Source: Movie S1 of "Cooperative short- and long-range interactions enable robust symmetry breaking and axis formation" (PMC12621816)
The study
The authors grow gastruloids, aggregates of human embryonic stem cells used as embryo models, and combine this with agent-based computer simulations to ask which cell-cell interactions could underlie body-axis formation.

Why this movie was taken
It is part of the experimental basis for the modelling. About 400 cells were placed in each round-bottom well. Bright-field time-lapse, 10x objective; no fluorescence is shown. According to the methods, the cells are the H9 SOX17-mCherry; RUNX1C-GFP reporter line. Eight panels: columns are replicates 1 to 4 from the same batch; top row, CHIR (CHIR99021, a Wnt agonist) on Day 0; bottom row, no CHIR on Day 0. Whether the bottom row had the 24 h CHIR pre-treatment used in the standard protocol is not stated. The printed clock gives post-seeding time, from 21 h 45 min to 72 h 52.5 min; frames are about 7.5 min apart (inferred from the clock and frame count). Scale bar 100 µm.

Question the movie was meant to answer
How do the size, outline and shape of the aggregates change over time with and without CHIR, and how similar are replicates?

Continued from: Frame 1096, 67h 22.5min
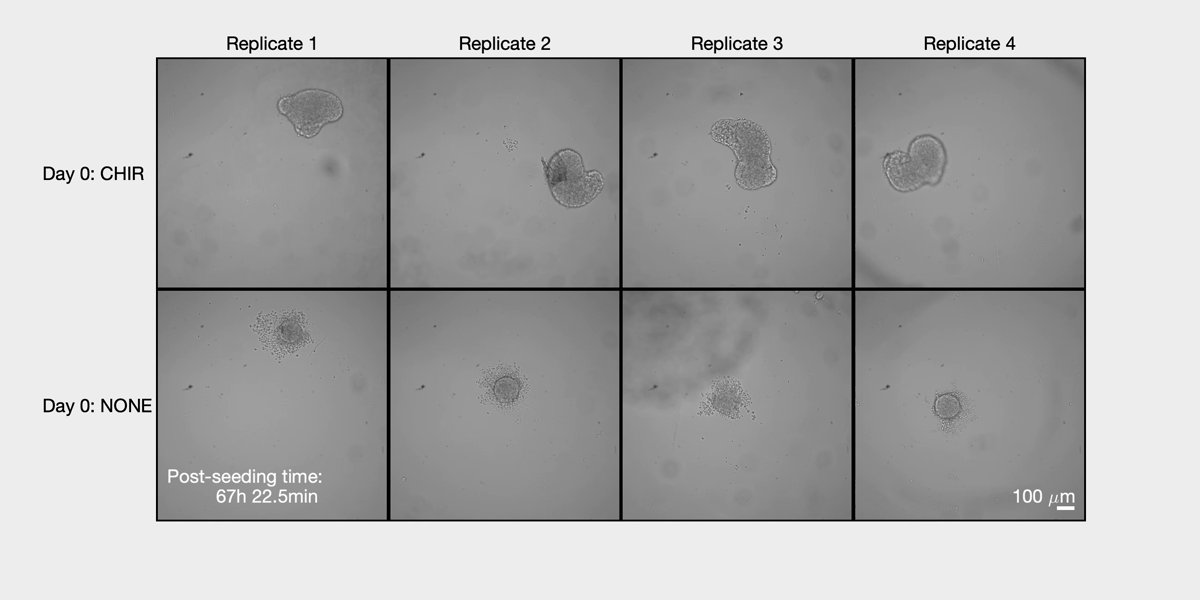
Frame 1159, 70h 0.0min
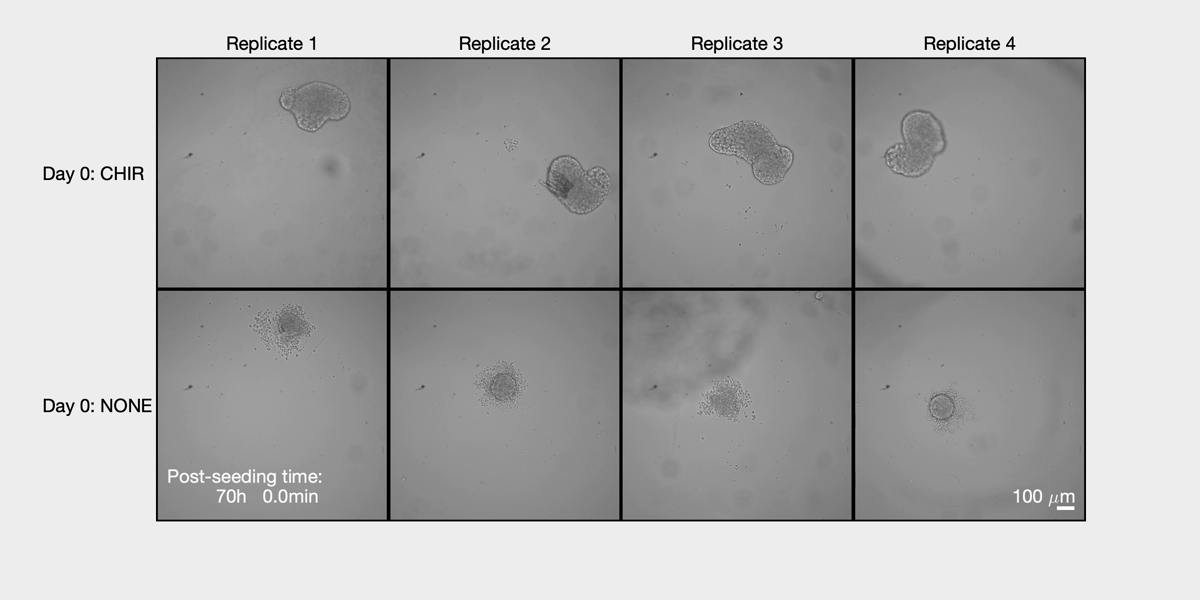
The CHIR-treated aggregates sharpen the boundaries between their lobes even as they turn. In replicate 3, the smooth end rounds into a ball-like lobe from about 68 h, set off from the cobbled body by a curved crease, while the body swings toward a slant and its hooked end opens into a blunt taper. A part that rounds up separately suggests high tension at its surface or along the boundary, or a tissue with different adhesion, although the lobes may partly overlap in depth.

Replicate 4 turns mainly after 69 h, and its cleft opens as the lobes come closer to lying end to end. This probably combines rotation with real unbending. Replicate 2 does the reverse: its cobbled lobe curls closer to the body, leaving a heart shape. Replicate 1 keeps a small knob, while its second broadens, through growth or a changed view.

Untreated aggregates remain compact and are shrinking rather than holding their size: replicate 4, whose rim is clear, narrows from about 156 to 150 µm. Cell loss, tighter packing or both could cause this. Debris increasingly obscures replicate 2's rim.

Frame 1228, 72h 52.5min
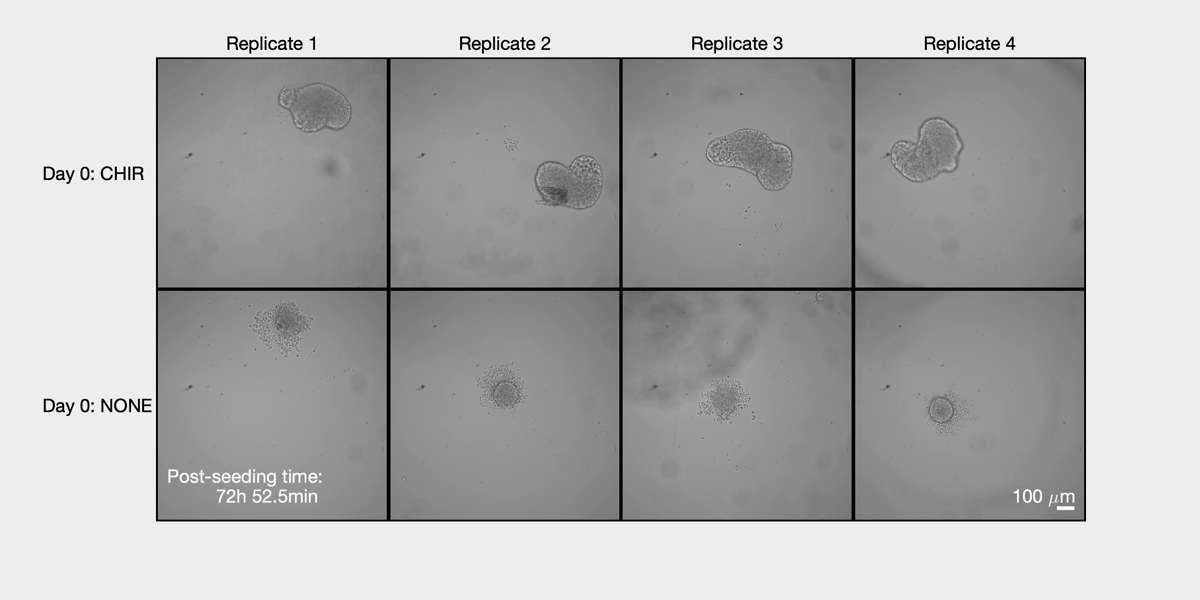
The CHIR-treated aggregates end the movie still lobed, but not all of their boundaries are fixed. In replicate 3, the crease around the ball-like lobe fades and the outer notch fills from about 72 h, leaving an arch roughly 500 µm end to end with only its inner notch. My reading of that lobe as rounding up separately now looks too strong; overlap in depth probably exaggerated it, although the tissues may also be fusing or flattening together. Replicate 4 turns and its body gains a scalloped side, while the cleft beside its cobbled lobe persists. Replicate 2 also turns but stays heart-shaped. Replicate 1 keeps a necked knob as its second corner flattens.

Untreated aggregates remain compact, at about 150 µm where their rims are clear. That matches their size at 22 h only because they widened to about 165 µm by 48 h and have since shrunk, their centres darkening as they did so, which suggests tighter packing, dying cells or both. Day 0 CHIR therefore goes with enlargement and lasting asymmetry in all four replicates. Their geometries differ, but each pairs a fine-grained body with one or more cobbled lobes; whether these form a patterned body axis remains unseen.

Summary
Each aggregate of human embryonic stem cells behaves as a cohesive tissue, in which adhesion and surface tension favour a sphere while division and cell rearrangement can enlarge or deform it. CHIR inhibits GSK3 and stabilises β-catenin; in other gastruloid work this alters fate, adhesion and motility. At 21 h 45 min all eight aggregates were near-spherical and about 150 µm across. CHIR-treated aggregates lost that shape mainly between 29 and 38 h: replicates 2 and 3 first, then replicate 1, which carried two buds by 38.5 h, and replicate 4, whose cobbled lobe was plain by 40.5 h. Replicate 3 elongated by 42 h, and replicate 2 drew its existing lobe into a finger at 43 to 45 h. These lobes later bent, turned and partly flattened, but none of these aggregates became spherical again. By 72 h 52.5 min they spanned roughly 410 to 520 µm, and the three without an attached mass covered about five times their starting area or more. Untreated aggregates stayed compact: where rims were clear they widened to about 165 µm by 48 h, then shrank back to about 150 µm, all within some debris. Division, cell movement and fate were never directly visible.

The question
The movie answers the question partly: clearly for the overall contrast, less so for exact outlines and replicate similarity. Treated aggregates enlarge and become lasting, irregular, lobed bodies; untreated ones stay round and end near their starting size. The frames at 21 h 45 min, 42 h 7.5 min, 54 h 7.5 min and 72 h 52.5 min show this. All four treated replicates had budded by about 41 h, and each ends with a fine-grained body and one or more cobbled lobes; they differ in lobe number, elongation and curvature. Untreated replicates are more alike, although debris hides replicates 1 and 3 and replicate 2 carried one small bud for at least 29 h. Rotation, two-dimensional projection, replicate 2's attached mass, four replicates from one batch and the uncertain pre-treatment limit the conclusion.

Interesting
1. Fine-grained, smooth-edged regions and cobbled ones coexist in all four treated replicates, in replicates 1 and 4 from about 40 h. They could be epithelial-like and looser tissues with different adhesion. In a human aggregate with Wnt activated in only some cells, those cells sorted into one hemisphere as they switched from E- to N-cadherin [PMC13160121]. The texture difference is fairly certain, though thin lobes look coarser; its identity is not. Staining for E-cadherin, N-cadherin, SOX2 and TBXT, with the line's SOX17 reporter, would test this.

2. Untreated aggregates gain perhaps 40% in volume by about 48 h and then lose it, while their centres darken and debris surrounds them. Cell loss may come to outweigh division, or the ball may pack more tightly. The rise and fall is quite certain in replicates 2 and 4, the cause is not. Cell counts, EdU labelling, cleaved-caspase-3 staining and a wash to remove debris would separate these.

3. Treated creases outlast many hours of turning, and buds seen before 41 h remain as lobes at the end in several replicates. Small initial differences may be amplified, and tissue stiffness or boundary tension may then resist rounding. Confidence is moderate, since rotation alters apparent shape. Light-sheet cell tracking, myosin inhibition and aggregate-fusion tests would help, with more replicates to measure onset.

